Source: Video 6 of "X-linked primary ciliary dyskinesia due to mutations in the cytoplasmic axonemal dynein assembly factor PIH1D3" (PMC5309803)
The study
The authors look for genes behind primary ciliary dyskinesia, a human disease of motile cilia, and study one candidate gene, PIH1D3, in patients' airway cells, cultured cells and zebrafish.

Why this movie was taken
It is part of the zebrafish test of the gene. The embryo is a hi1392Tg mutant, carrying a transgenic insertion in pih1d3, the single zebrafish counterpart of PIH1D3. The region filmed is the pronephros (embryonic kidney), whose tubules carry bundles of cilia. The paper's pronephric recordings are of anaesthetised embryos at 48 h post fertilization. This is label-free high-speed DIC imaging (40x water immersion objective): grey levels show optical contrast, not a fluorescent marker. Single panel. The printed clock runs from 0 to about 0.27 s, about 2.8 ms per frame if frames are evenly spaced; the paper mentions 1,000 frames per second for its kymograph videos, so the original frame rate of this file is unsure. Scale bar 10 µm. A separate movie shows the pronephros of a control sibling.

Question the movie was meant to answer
What, if any, movement do the pronephric cilia of a pih1d3 insertion mutant show?

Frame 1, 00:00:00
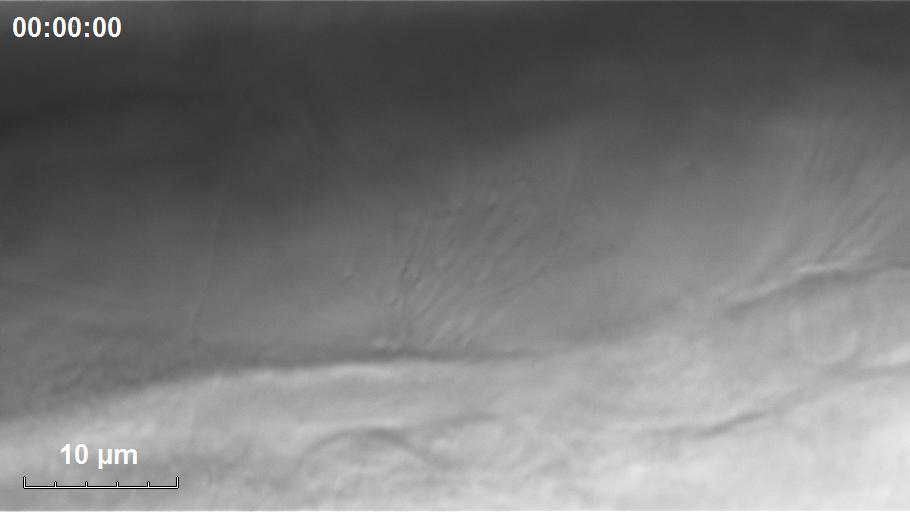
The pronephric tubule is a simple epithelial tube whose cells send motile cilia into a fluid-filled lumen. In the zebrafish pronephros, multiciliated cells bearing bundles are interspersed with single-ciliated transporting cells, and their beating normally helps drive filtrate toward the cloaca. Each stroke depends on axonemal dynein arms, large motors that are preassembled in the cytoplasm and then carried into the cilium. PIH1-domain proteins act with chaperones in that assembly in other systems, so losing pih1d3 could leave axonemes built but short of motors. The movie tests this by asking whether mutant cilia move.

The mutant cells have clearly built cilia: from the sharp apical border of the epithelium, one tuft fans into the lumen as separate shafts roughly 10 µm long, a second tuft rises from a neighbouring stretch of wall, and a fine isolated line may be a single cilium. The rounded outline beneath the second tuft is probably a nucleus. So gross ciliogenesis has not failed here. The shafts are splayed and slanted across a seemingly roomy lumen, which might reflect fluid build-up and tubule dilation, but the opposite wall is not clear and there is no control in view. One frame cannot distinguish stalled cilia from cilia caught mid-beat.

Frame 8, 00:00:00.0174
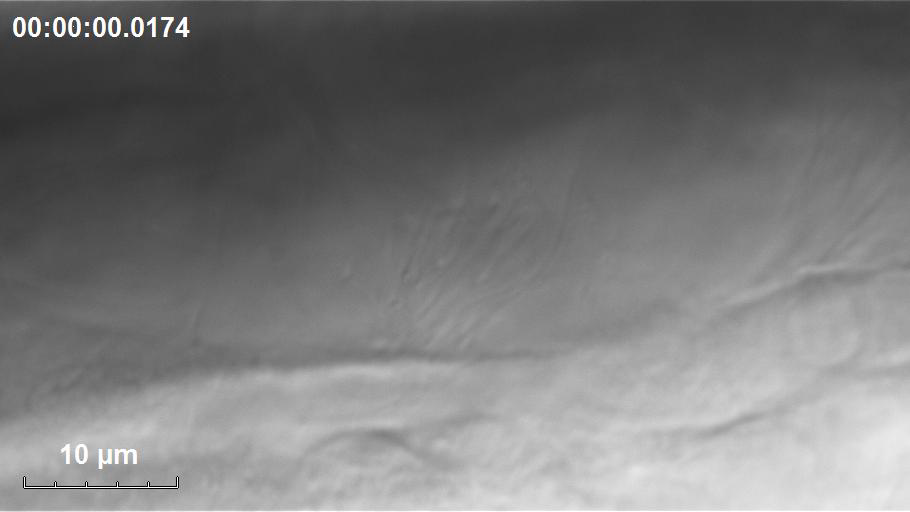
The cilia of the mutant tufts hold their posture over these 17 ms. The shafts of the central tuft keep their slant, spacing and attachment to the apical membrane, and the second tuft stays splayed, with no bend travelling from base to tip. In the control sibling, filmed with the same clock, pronephric tufts beat at about 65-69 Hz, so this interval would hold slightly more than one full cycle of a healthy bundle. The stillness of the tufts therefore argues against normal, fast beating and fits axonemes that lack enough working dynein arms to slide their microtubule doublets, although DIC cannot show the motors.

The lumen is not wholly inert. Beside the isolated fine line, on the side away from the tufts, a very faint short filament tilts so that its far end swings by about 1.5 µm. It is probably a cilium with its base out of focus, so slow or abnormal movement of some cilia is already possible.

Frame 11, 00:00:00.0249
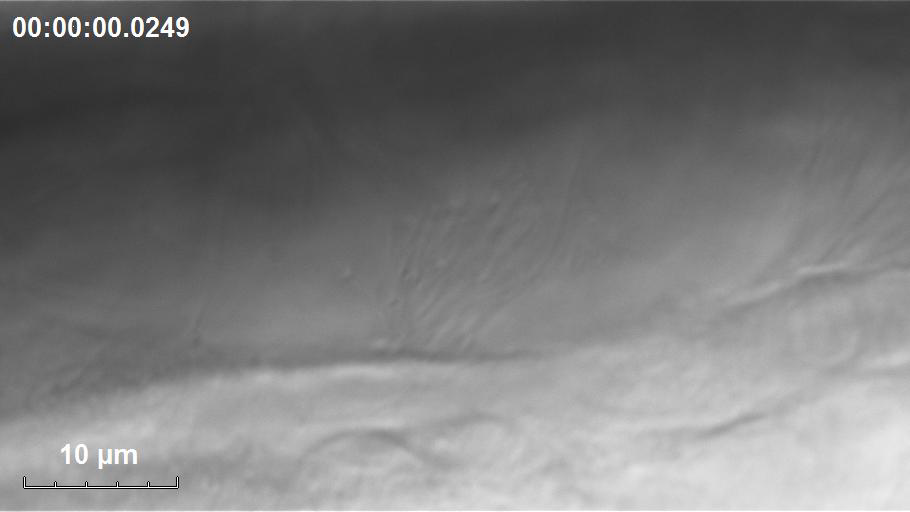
The tufts remain still for another 7.5 ms, which brings their quiet stretch to about 25 ms. At the 65-69 Hz of the control sibling, that is more than one and a half beats, so a working tuft should have swept out and back. Instead, the central tuft keeps its slant and spacing, and the shafts of the second tuft rise from the same apical points at the same angles, as expected of axonemes without dynein force.

Away from the tufts something does move. The faint filament beside the isolated fine cilium begins to curl at one end, and near the apical border on the same side a small compact point, perhaps a cilium turned end-on at a bend or tip, comes into view and starts toward the fine cilium's base. A few mutant cilia may therefore still bend, while those in the two tufts do not.

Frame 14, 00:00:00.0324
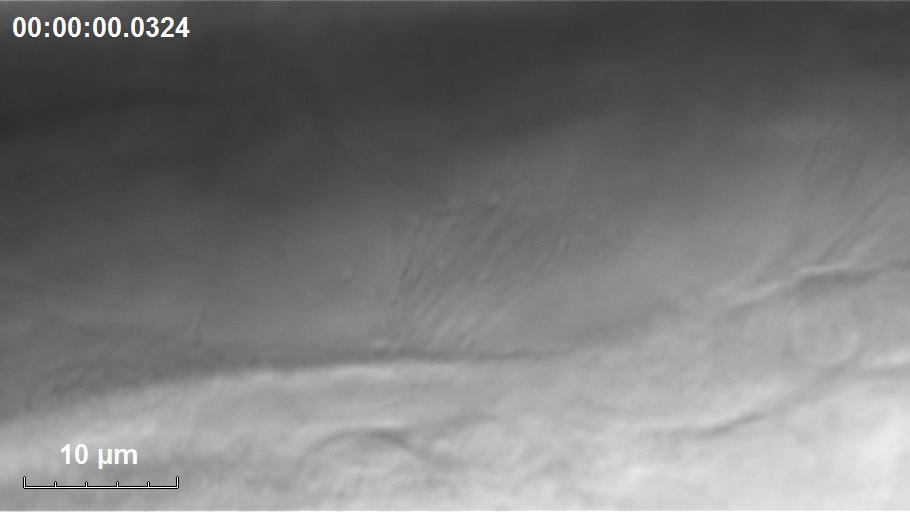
A bend now appears to travel along a faint cilium in this mutant lumen. The compact point near the apical border advances about 2 µm in 7.5 ms toward the base of the isolated fine cilium, trailing a short curved tail, a speed of nearly 0.3 mm/s. The filament higher beside the fine cilium has curled into a hook. Such fast, directed movement of a slender filament is hard to explain by focus, and active bending of a cilium, or one dragged by an active neighbour, is more likely.

The tufts do not join in. Their quiet record reaches about 32 ms, two cycles at the control sibling's 65-69 Hz, with slant and attachments kept. At the edge of the central tuft nearest the second tuft, a short kink slips outward by about 1 µm just beyond the outermost shaft, which may be why that shaft looks broken. Most cilia thus seem paralysed, while a few probably keep some dynein force.

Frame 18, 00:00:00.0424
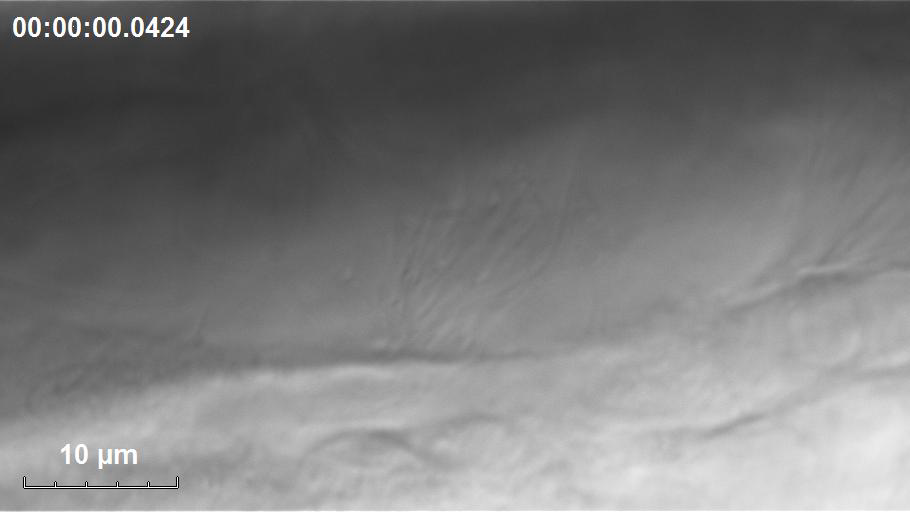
The travelling bend continues: the compact point runs another 3.7 µm in 10 ms along the same line toward the base of the isolated fine cilium and nears the apical border. The fine cilium's lower part rocks by about 0.3 µm as this happens, probably pushed by fluid or touched by its neighbour, while its upper part is hidden where the hooked filament approaches. Movement this fast needs a motor, so some axoneme nearby must still slide its doublets.

The tufts again make no stroke, and their quiet record spans about 42 ms, nearly three cycles at the control sibling's rate. The shafts of the central tuft keep their slant and apical attachments, and the second tuft keeps its fan. The outermost shaft of the central tuft can now be followed as one curved line, with a faint second filament beginning to arch beyond it. Loss of normal beating in the tufts fits missing dynein force, but the paralysis does not extend to every filament in the lumen.

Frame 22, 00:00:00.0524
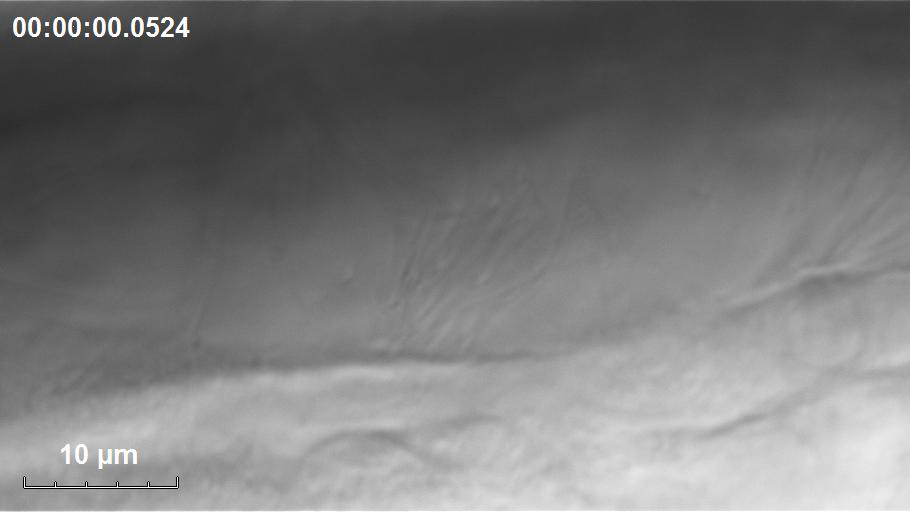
The mutant lumen now shows two slow movers on either side of the central tuft. The hooked filament crosses the isolated fine cilium, moving toward the tuft, and between the central and second tufts a faint filament about 6 µm across arches over and bends back toward the wall. Their curved shapes change within milliseconds, which suggests ciliary bending. It resembles neither the narrow, regular beat of the control sibling's tufts nor the rigid shafts beside them.

The tufts themselves hold still, and their quiet record reaches about 52 ms, more than three control cycles. The central tuft keeps its slant and attachments, and the second tuft stays fanned. The fading of the outermost shaft coincides with the arching filament crossing beside it, and that of the fine cilium with the passing hook, so crossing filaments explain these changes at least as well as focus does. Some axonemes probably have a little dynein force, and most too little to beat.

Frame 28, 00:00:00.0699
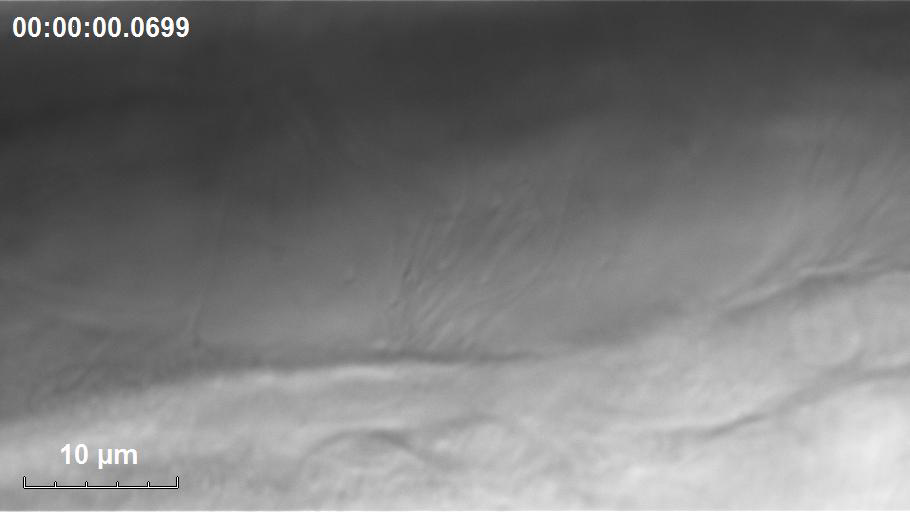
The hooked filament has passed the isolated fine cilium and straightens on its far side, so the fine cilium can be traced again from its base upward. In the upper lumen between the central and second tufts, another compact point, probably a cilium tip, moves about 3 µm away from the epithelium in these 17 ms. The movers lie at different places along the tubule, so weak motility is probably not confined to one cilium, though a single active bundle stirring its neighbours is also possible.

The tufts still generate no stroke. At about 70 ms their quiet record spans four to five cycles at the control sibling's rate. The shafts of the central tuft stay parallel and slanted, and the second tuft's longer shafts keep their splay with no bend travelling outward. The slight softening and sharpening of the nucleus and cell borders is a focus or recording effect. Axonemes built but short of dynein force remain the best explanation for the tufts.

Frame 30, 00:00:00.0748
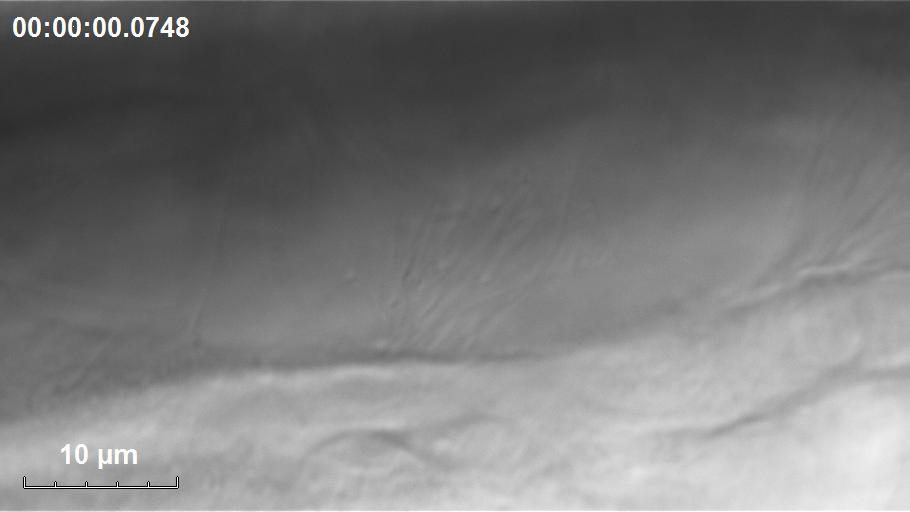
The tufts again make no stroke in these 5 ms, and their quiet record of about 75 ms would hold about five cycles of the control sibling's tufts. The shafts of the central tuft keep their slant and apical attachments, and the second tuft stays splayed, with no bend moving toward the tips.

Just outside the outermost shaft of the central tuft, a short kink is starting outward again from where one moved about 50 ms earlier. The filament that had crossed the isolated fine cilium lies nearly straight beyond it. A return to the same place points to a repeated bend, not drifting debris, though one repeat cannot establish a rhythm. Such a slow cycle would fit an axoneme with only part of its dynein complement, since outer arms supply most of the power and mainly set beat frequency in Chlamydomonas (PMC5349678).

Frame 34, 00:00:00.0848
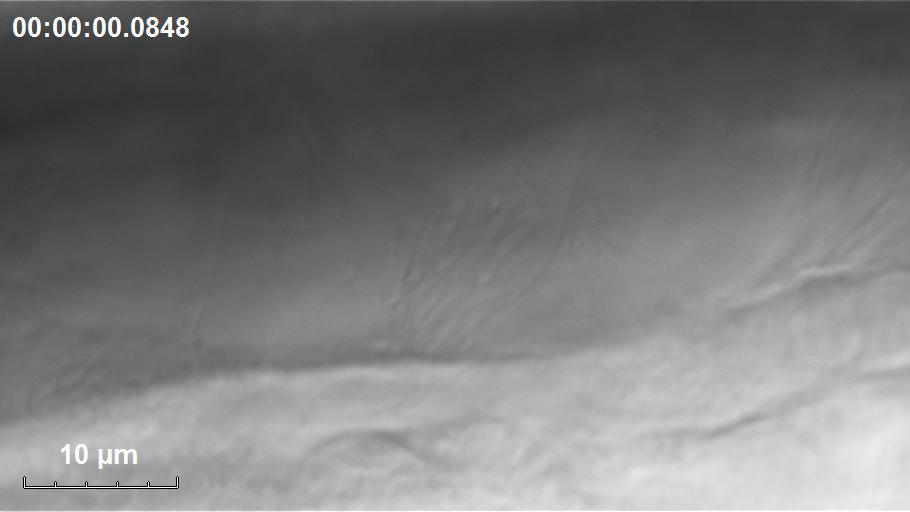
The slow bend repeats. A compact point enters again beside the isolated fine cilium and moves along the same line toward its base, about 54 ms after the first pass, which corresponds to roughly 18 Hz. A filament that follows the same path twice is probably an attached cilium, and its rate is about a quarter of the 65-69 Hz measured in the control sibling's tufts. A loose fragment would be expected to wander.

The tufts still produce no stroke, and their quiet record reaches about 85 ms, longer than one cycle of this slow mover. The shafts of the central tuft stay slanted from the same stretch of apical membrane, and the second tuft keeps its main fan. The mutant epithelium therefore seems to carry mostly rigid cilia and a few that beat slowly, as could happen if dynein-arm assembly is severely reduced but not always enough to abolish bending.

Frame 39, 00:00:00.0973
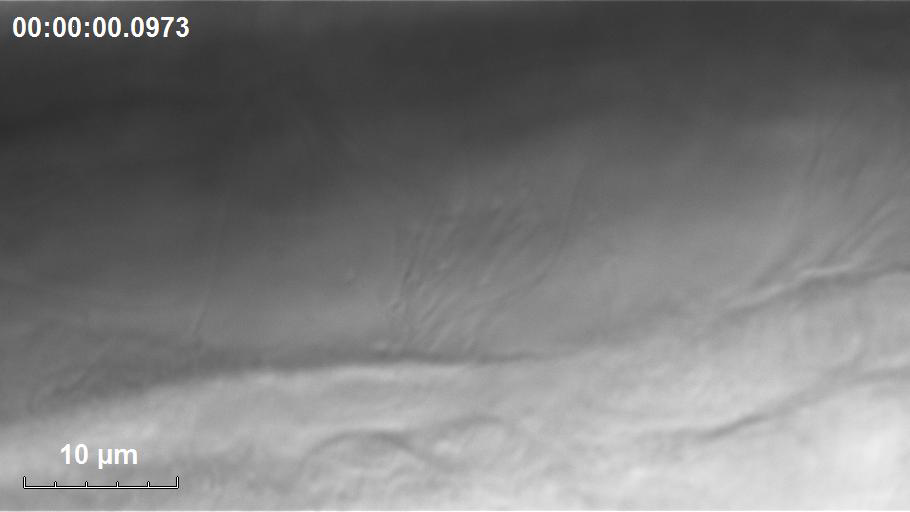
The second slow bend runs its course: the compact point travels about 3.8 µm in 12.5 ms, some 0.3 mm/s, toward the base of the isolated fine cilium, much as in the first pass. At nearly the same time a faint filament arches over again between the central and second tufts. The similar period of both, about 50-55 ms, might reflect similar weakened axonemes, or coupling through the fluid.

The tufts make no stroke, and their quiet record reaches about 97 ms. The central tuft keeps its slant and apical attachments, its outermost shaft follows the same curved path, and the second tuft holds its fan. Rigid tufts could hardly drive fluid along the tubule, and a few slow cilia would probably stir it without much pumping. Flow itself remains untested: the small speck beside the central tuft shifts only with the epithelium, so it is probably tethered or the tip of a faint cilium.

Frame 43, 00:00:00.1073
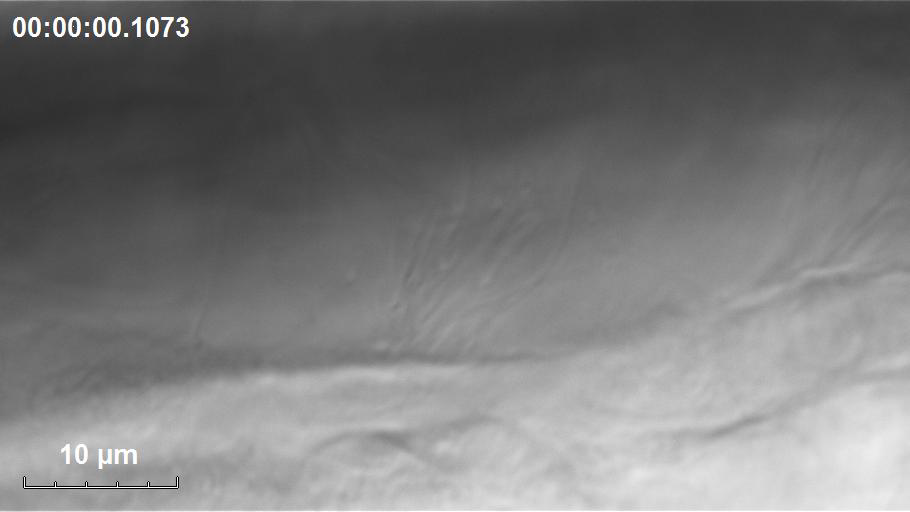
The second slow bend ends as its compact point reaches the apical border near the isolated fine cilium and can no longer be followed, and the arch between the two tufts sinks toward the epithelium. The tufts make no stroke. Their quiet record reaches about 107 ms, roughly seven cycles at the control sibling's rate, with the central tuft keeping its slant and attachments and the second tuft its main fan.

Anaesthesia is an unlikely cause of this stillness. Tricaine mainly silences nerve and muscle by blocking sodium channels, and the control sibling, filmed in the same series, beats at 65-69 Hz. The bends in this embryo also show that at least some cilia have fuel and can move. A defect within most axonemes, probably missing dynein arms, is the better explanation for the still tufts, with the few moving cilia perhaps keeping a residual set of arms.

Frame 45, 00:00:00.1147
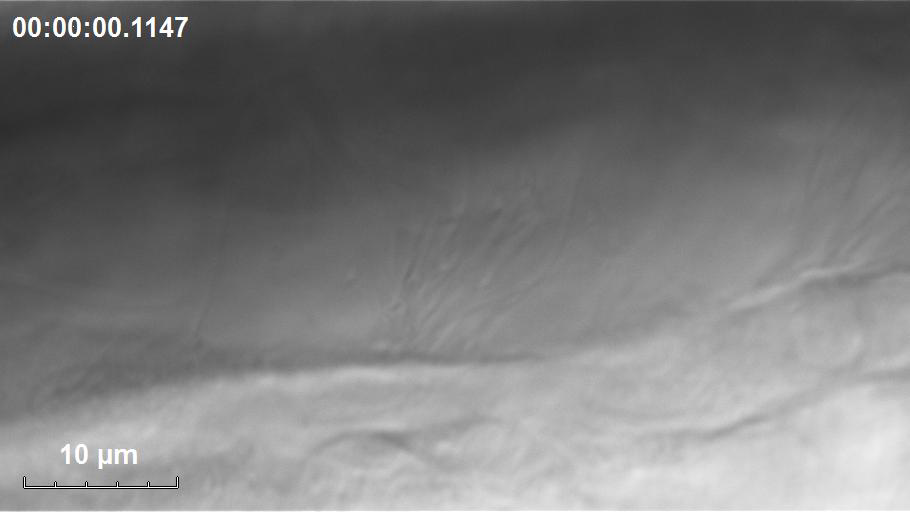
The tufts again make no stroke, which takes their quiet record to about 115 ms. In the central tuft the shafts keep the same slant and apical attachments, and in the second tuft the longer shafts rise from the same points. The slow filament beside the isolated fine cilium is between passes: no compact point travels along its path, and only a nearly straight, faint line lies there.

The pause is as expected of a cilium that bends every 50-60 ms and spends much of its cycle extended or out of focus. The two tufts stand on separate stretches of epithelium, so their shared stillness is hard to blame on one damaged cell. A defect common to these cells, probably poor dynein-arm assembly without normal pih1d3, explains it more simply, and uneven loss of arms between cilia could explain why a few still move.

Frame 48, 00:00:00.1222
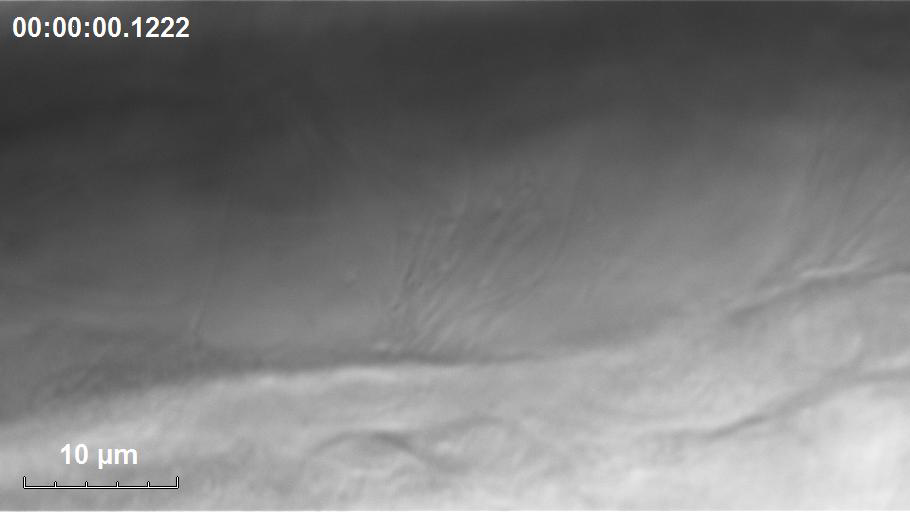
The whole epithelium has swayed slowly since the start, by about 0.27 µm, and the tufts have ridden along with it. The control sibling's tissue sways by a similar amount, so this is probably heartbeat or vibration and says nothing about ciliary motors. Relative to the wall, the shafts of the central tuft keep their slant and attachments, and the tufts' quiet record reaches about 122 ms, some eight control cycles.

In the second tuft, a slender, steeper filament on the side facing the central tuft becomes distinct among its fixed neighbours. It was not so clear in the previous frames, and its appearance could mark a mobile cilium entering the focal plane or a shift in focus. The neighbouring shafts do not lean with it, so there is no sign of a strong pulse of fluid through the tuft. Axonemes lacking dynein force remain the probable cause of the stillness in most shafts.

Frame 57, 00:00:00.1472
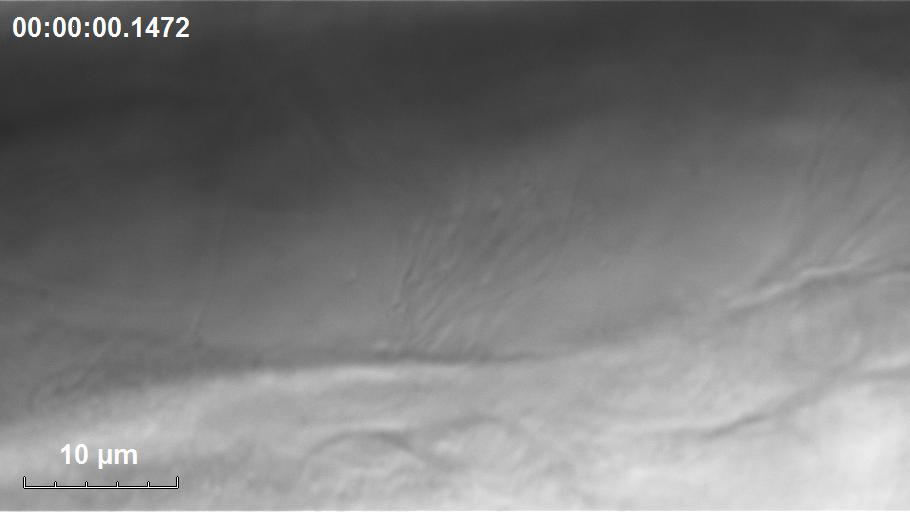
The second tuft also holds a moving member. Over these 25 ms the slender filament on its side facing the central tuft tilts by 1-2 µm toward the lean of the other shafts, which stay in place. Beside the isolated fine cilium, a third slow pass begins, about 60 ms after the second, and a kink again slips out beyond the central tuft's outermost shaft. Residual bending at roughly 17 Hz is therefore seen at more than one place along the epithelium.

Most shafts remain rigid, and their quiet record reaches about 147 ms. Slow bending in a few cilia and none in the rest is compatible with dynein loss that is severe but uneven or incomplete. In zebrafish sperm, loss of the PIH1D3 counterpart Twister removes outer arms and inner arms c, d and g, while other inner arms remain (PMC6008050). Whether pronephric cilia lose the same set is a guess, and DIC cannot show the arms.

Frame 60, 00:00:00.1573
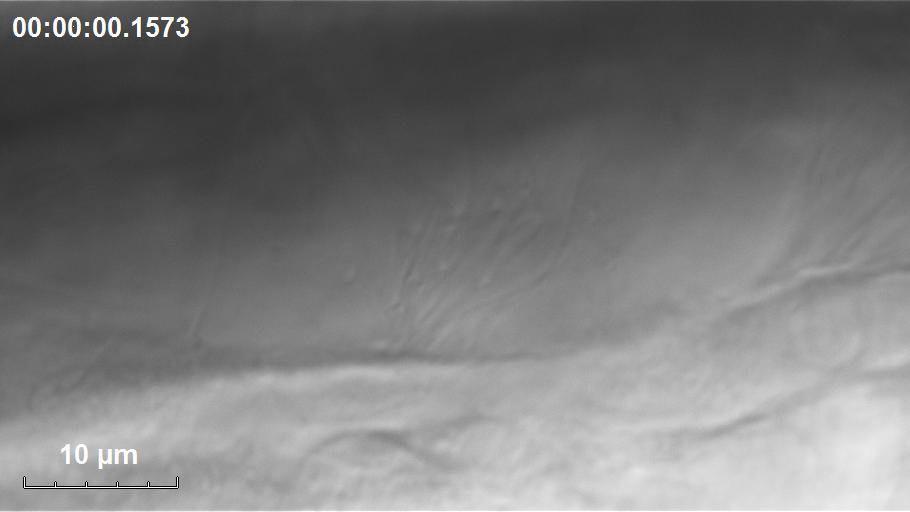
The third slow bend advances: the compact point beside the isolated fine cilium covers about 3 µm in 10 ms along the path of the first two, and a filament arches over again between the central and second tufts. Three passes at intervals of about 55 and 60 ms make a repeated, slow ciliary beat the likeliest reading, at about a quarter of the control sibling's rate.

The tufts themselves make no stroke, and their quiet record reaches about 157 ms. In the central tuft, small bead-like points, some probably tips or shafts crossing the focal plane, move only with the slow sway of the epithelium. A tip would travel a micrometre or more in even a weak stroke. These shafts hold their shape probably because doublets and cross-links make the axoneme stiff, so a scaffold without motors stays straight while a few better-equipped cilia bend beside it.

